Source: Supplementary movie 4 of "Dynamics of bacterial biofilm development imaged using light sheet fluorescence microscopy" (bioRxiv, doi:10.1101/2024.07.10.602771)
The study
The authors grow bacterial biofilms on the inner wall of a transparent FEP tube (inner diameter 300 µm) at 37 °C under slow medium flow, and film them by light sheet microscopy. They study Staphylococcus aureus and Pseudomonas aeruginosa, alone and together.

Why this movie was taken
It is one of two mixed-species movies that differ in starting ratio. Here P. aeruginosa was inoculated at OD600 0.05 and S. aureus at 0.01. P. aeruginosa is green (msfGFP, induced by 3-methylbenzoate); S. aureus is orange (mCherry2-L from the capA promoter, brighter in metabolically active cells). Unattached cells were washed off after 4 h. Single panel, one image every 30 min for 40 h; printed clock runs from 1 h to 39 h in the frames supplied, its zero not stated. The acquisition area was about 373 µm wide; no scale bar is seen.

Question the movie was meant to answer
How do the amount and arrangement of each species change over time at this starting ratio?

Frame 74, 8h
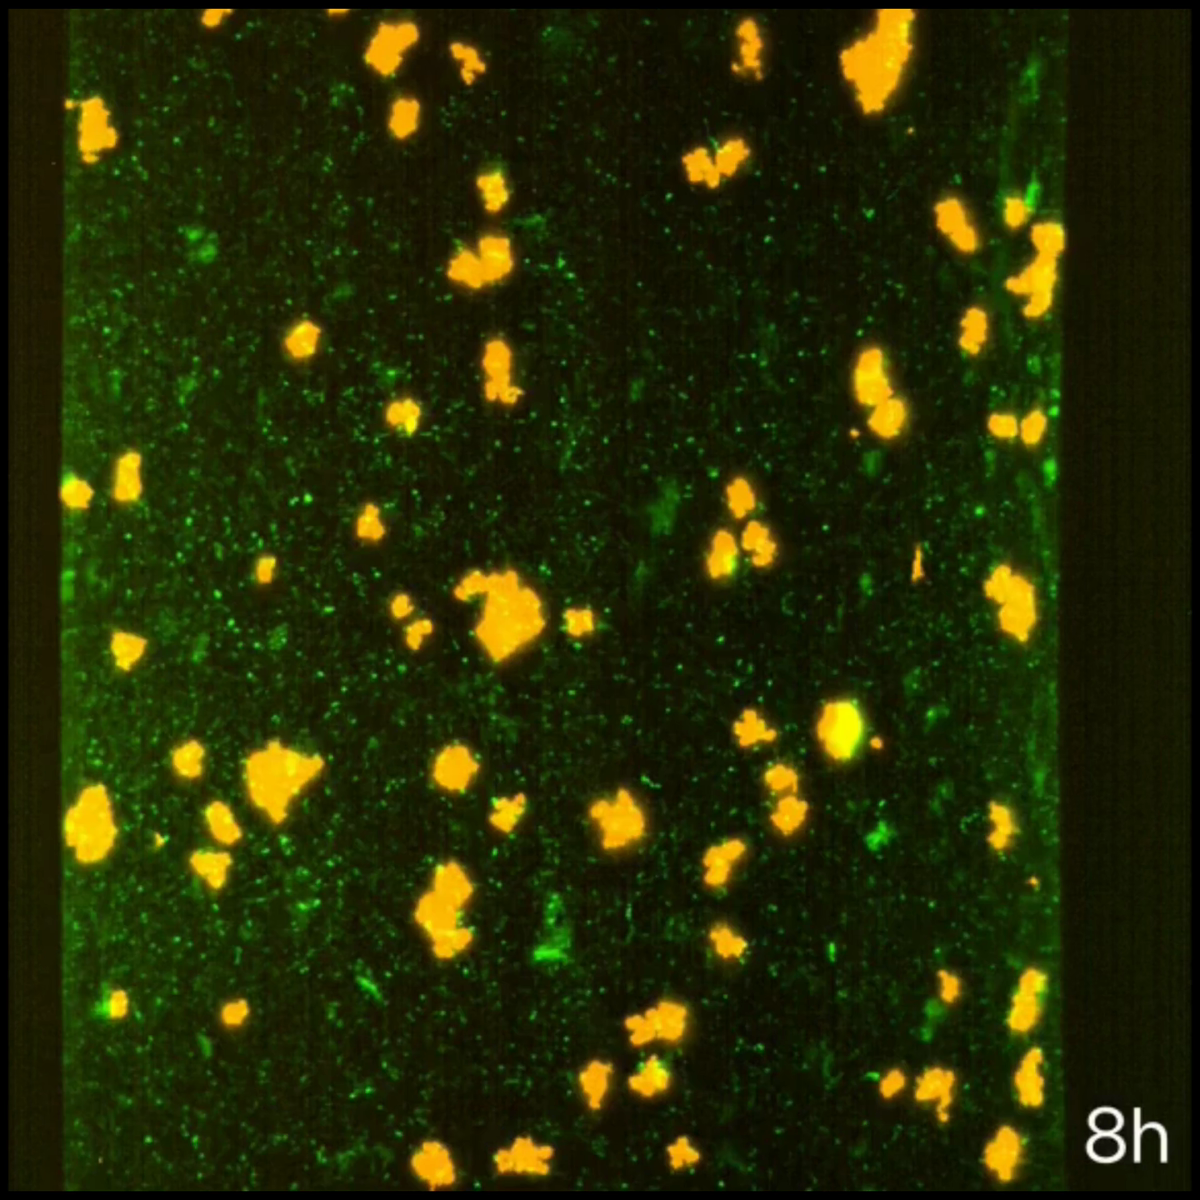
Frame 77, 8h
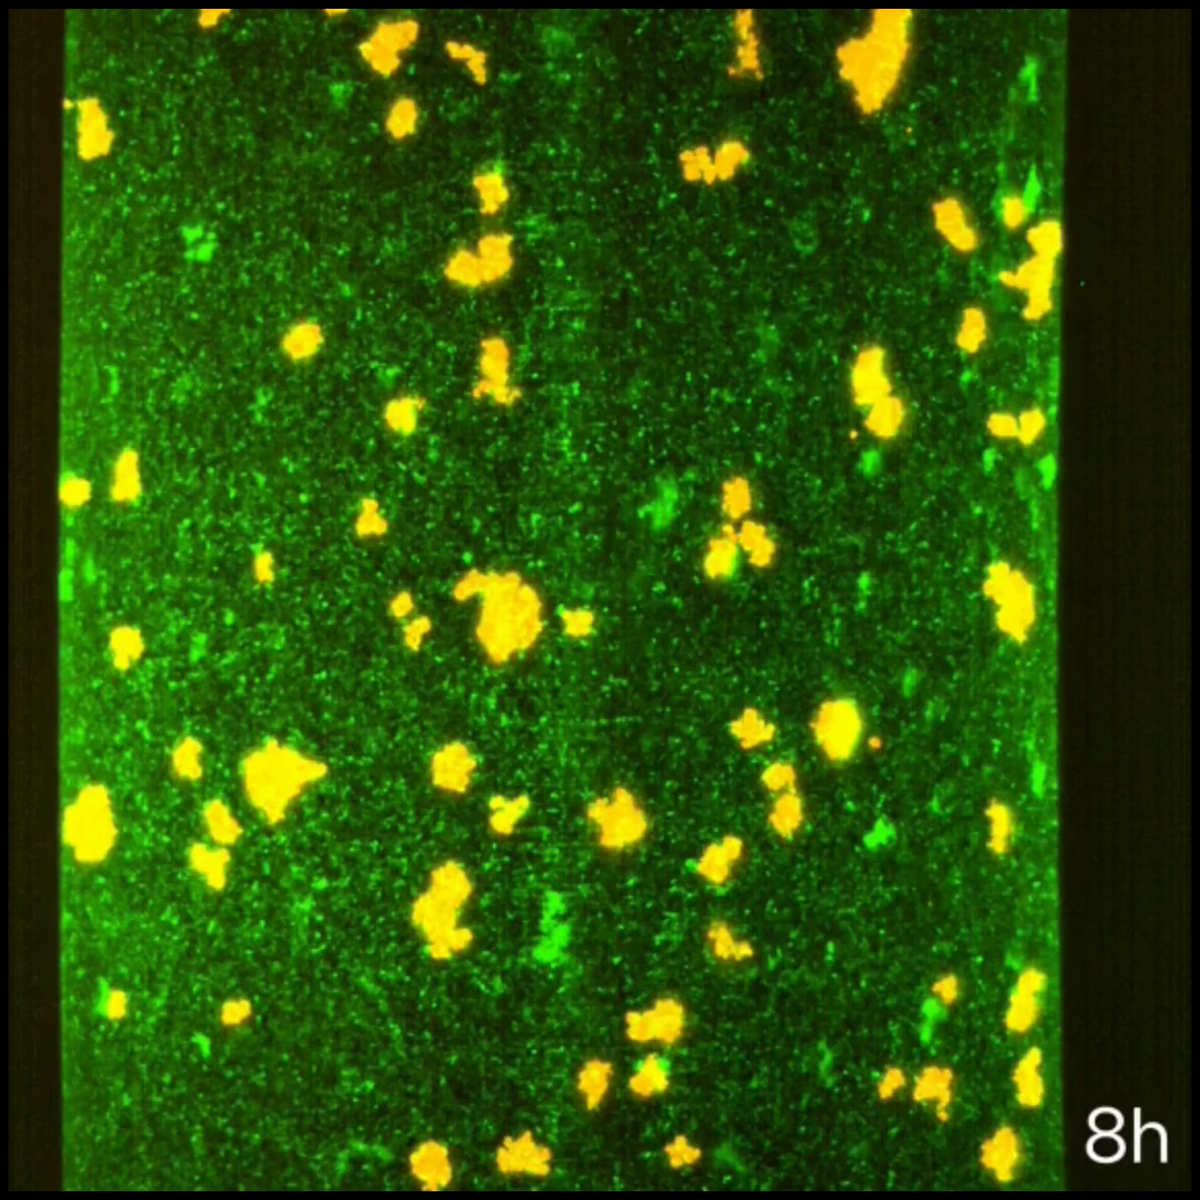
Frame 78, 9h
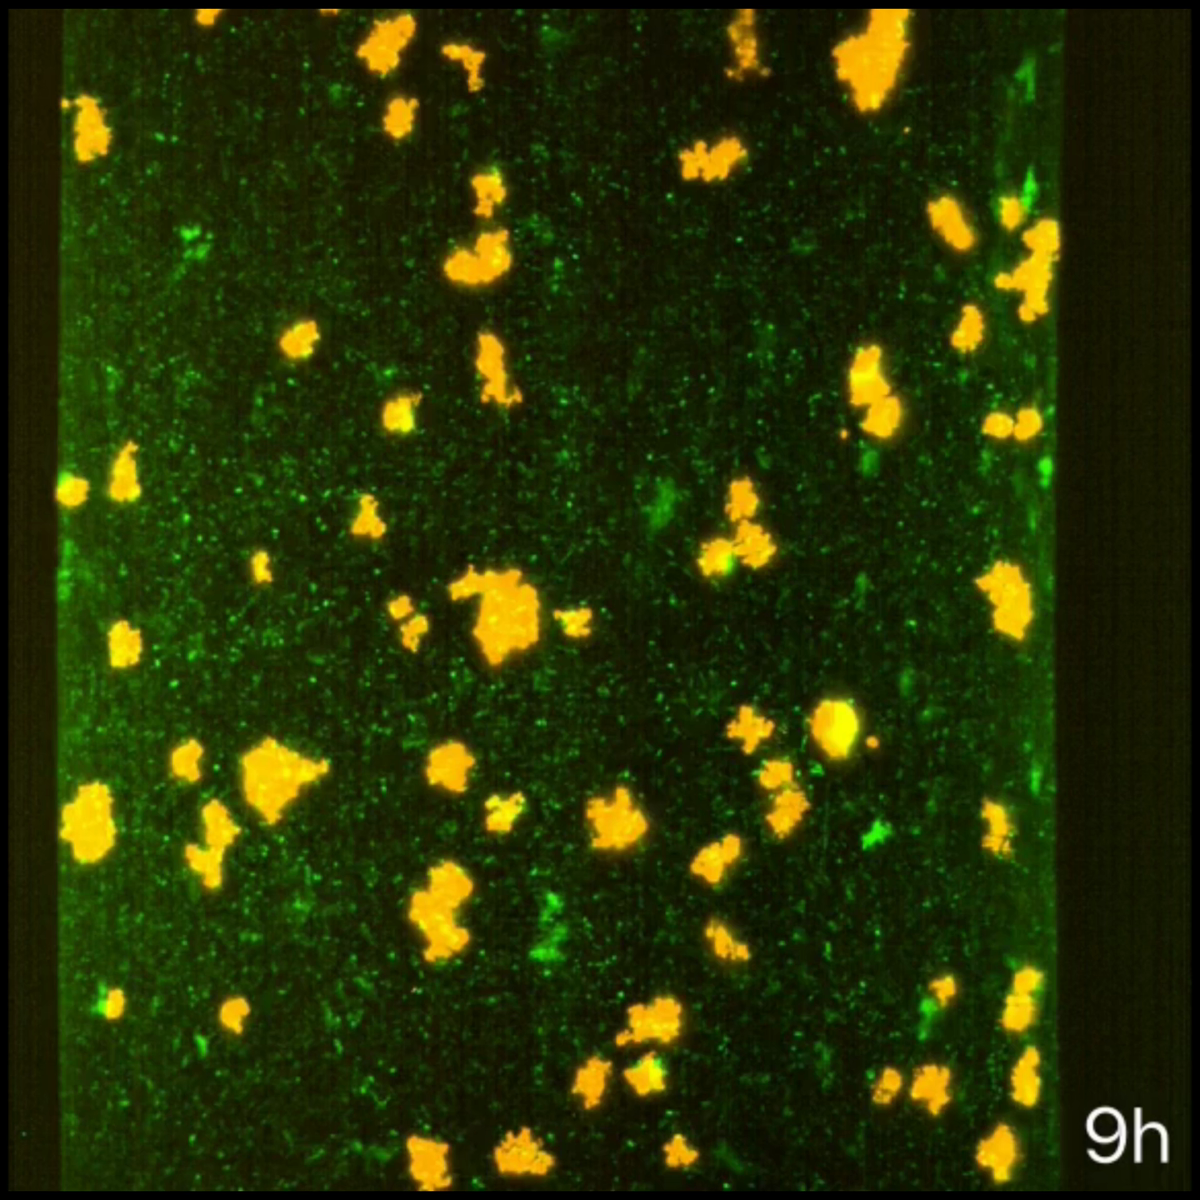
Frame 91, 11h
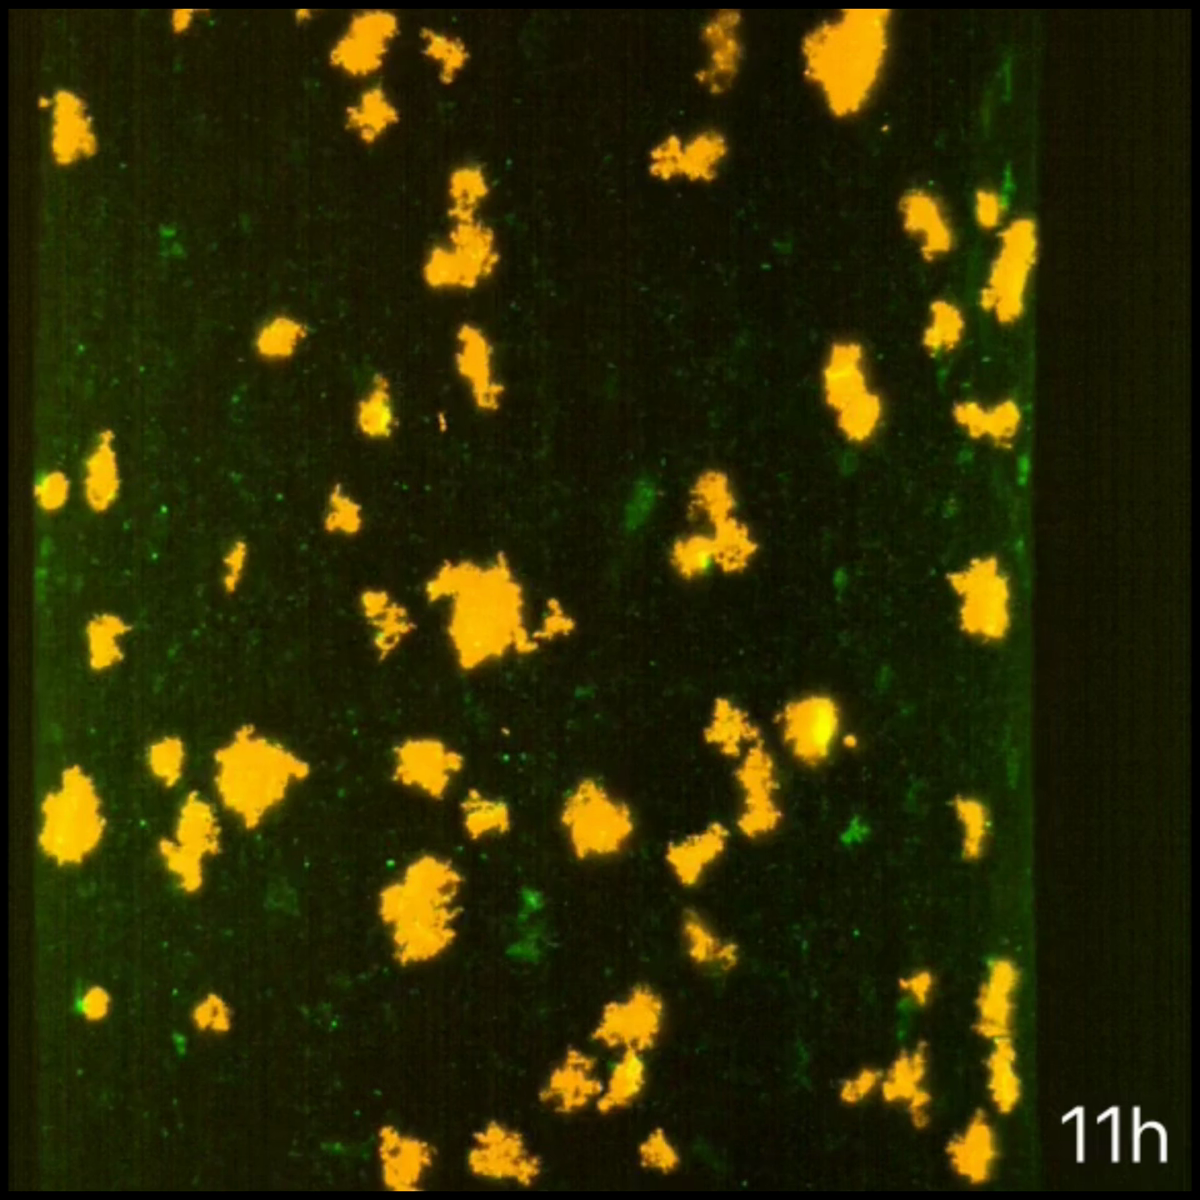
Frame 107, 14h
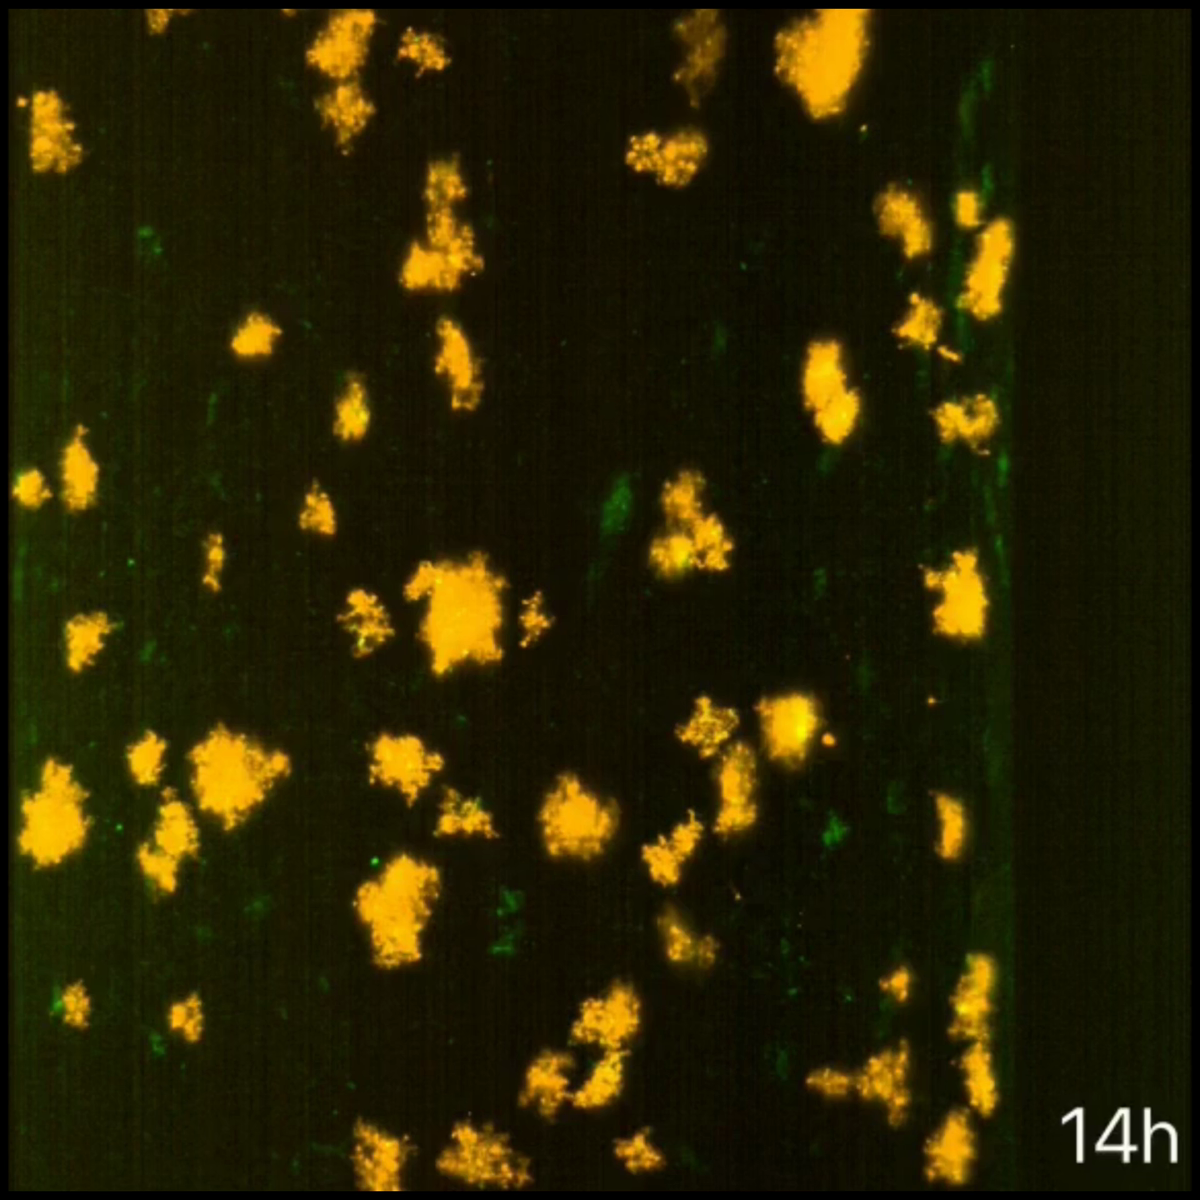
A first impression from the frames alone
P. aeruginosa occupies one-sided tails beside S. aureus clusters, and one such site is already occupied hours before it brightens. Seen: from 19-20 h P. aeruginosa tails extend along the tube axis from the same end of several groups. Below the fused pair a P. aeruginosa spot lies at that end as early as 7-8 h, is faint at 11-16 h and becomes the bright tail at 19-20 h. Inference: S. aureus clusters may shelter a slow-flow pocket where P. aeruginosa is retained, so one species would shape the other's niche mechanically. Chemical attraction or surface motility along the flow axis could also give a one-sided pattern; the central patch has a tail without being an S. aureus cluster, which favours flow.

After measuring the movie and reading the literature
One-ended green tails at few clusters
At most 3 of 38 Staphylococcus clusters carry a strong Pseudomonas patch at their lower end when the green signal rises at 20 hours (1 of 38 has one at its upper end), and only 1 of 34 had a clear patch there through the preceding hours, so a general sheltering effect is not shown, though a weak one in a minority of clusters is not ruled out.

What cannot be tested comes first: the image's flow direction is not stated, there is one tube per condition, and no flow reversal. No cause is shown.

What is seen: a P. aeruginosa spot sits below a fused S. aureus pair from about 5-6 h to the end, dimming and brightening with the rest of the field. The reader was right that it was there long before 20 h. Two thin tails, on the central green patch and below one low cluster, point the same way at 20 h.

Several facts narrow the meaning. The brightening is field-wide: cluster-free windows rise 3.7-fold (median) and the pair spot 3.9-fold. The central tail lies on a spot already present at 1 h; only its continuous strand is new, appearing within one 30-min step and then fading. A strong lower-end excess occurs in 3 of 38 clusters at frame 136, against 1 of 38 at the upper end, and a clear persistent early spot in 1 of 34. Averaged over clusters the difference is not significant at frames 133, 136, 160 and 178, nor from 85 to 131. The other mixed movie shows no lower-end excess.

Some results go against my reading. At frame 146, 8 of 37 clusters lean to the lower end and 1 to the upper (mean p=0.021). Patch counts at frames 102 and 146 exceed random shifts. A spot as persistent as the pair's turns up at a lower end in only 7% of random placements, at either end in 14%. Green patches away from S. aureus tend to lie along the tube here but hardly do so in P. aeruginosa alone. The cluster test would usually miss an effect in fewer than about 8 of 38 clusters.

I therefore put chance-placed microcolonies with some flow-drawn material at about 60%, and shelter behind a minority of S. aureus clusters at about 20%. Gravity could mimic flow, since the imaged arm is drawn vertical; a lateral light sheet should not cast axial shadows.

Fig. 6c pictures the central tail without comment; the passages read do not mention it. Lee-side attachment of swimming P. aeruginosa to inert pillars and downstream streamers on microcolonies are published. The only new element would be a second species as the obstacle, and these counts do not establish it.

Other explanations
1. Lee-side shelter at a minority of S. aureus clusters (the reader's idea), about 20%. For: f146 asymmetry (8 v 1 of 37), f102 patch count (10 v 3), chance placement of the pair spot P=0.07; 'lower' is downstream if the image is oriented like the Fig. 1 scheme. Against: not significant at f133, f136, f160, f178 or f85-131; reversed at f72; 0 of 1 other mixed movie; the central tail has no S. aureus body. Image orientation not stated.
2. Streamers drawn from P. aeruginosa patches alone: part of the best reading for 2 of 3 sites. Against as a full account: the pair spot is 13-15 h older than the rise, and Movie 2 patches show no tail direction.
3. Gravity, about 8%: the imaged arm is drawn vertical, so it can mimic flow. Untested.
4. Chemotaxis to S. aureus, about 5%: known but predicts surrounding or invasion.
5. Optical shadow, bleed-through or drift, under 5% for the three sites: sheet enters from the sides; red asymmetry only -2.0 to +0.7; tails survive unmixing and registration. Clipped display makes fold changes of bright patches lower bounds.

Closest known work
Nearest: PMC7275075 (opened, passages): motile P. aeruginosa and E. coli attach on the leeward side of pillars and downstream of corrugation apexes. Same: a lee side favoured under flow. Differs: inert obstacles, known flow, initial attachment quantified. What would be left as new is a second species' living cluster as the obstacle, and that is what the counts here fail to establish.
PMC11735801 (opened, passages): B. subtilis microcolonies lean and grow streamers downstream in laminar flow. Same: one-sided axial tail on a patch. Differs: one species, larger shear and size.
PMC11389416 (opened, passages): P. aeruginosa moves to S. aureus colonies by type IV pili, surrounds and invades them. Same pair; no one-ended pattern in the passages read.
PMC6222129 (opened, passages): matrix effects in this species pair; nothing on lee-side position in the passages read.
PMC5283829 (abstract only): P. aeruginosa matrix producers locally obstruct flow, allowing non-producers to coexist.

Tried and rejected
Column-wise four-side comparison, 15 frames: no up/down effect except f117, slightly reversed (p=0.03). Pixel-pooled sector map: f133 10.1 below v 3.3 above, f136 10.7 v 3.3, f141 6.4 v 0.9, f146 6.8 v -0.3; per-cluster tests reduce this to p 0.02-0.16 at f133, f136 and f146. Axial skew of free patches in this movie: none except f85 (p=0.03). Movie 2 skew: tiny, p=0.010 at f160, otherwise p>=0.069. My earlier argument that axial stretching needs no S. aureus is weakened because Movie 2 patches are near random in orientation. Special brightening of the pair spot: rejected. Frames are not independent and p values are uncorrected. Flow sign could not be read from streaks.

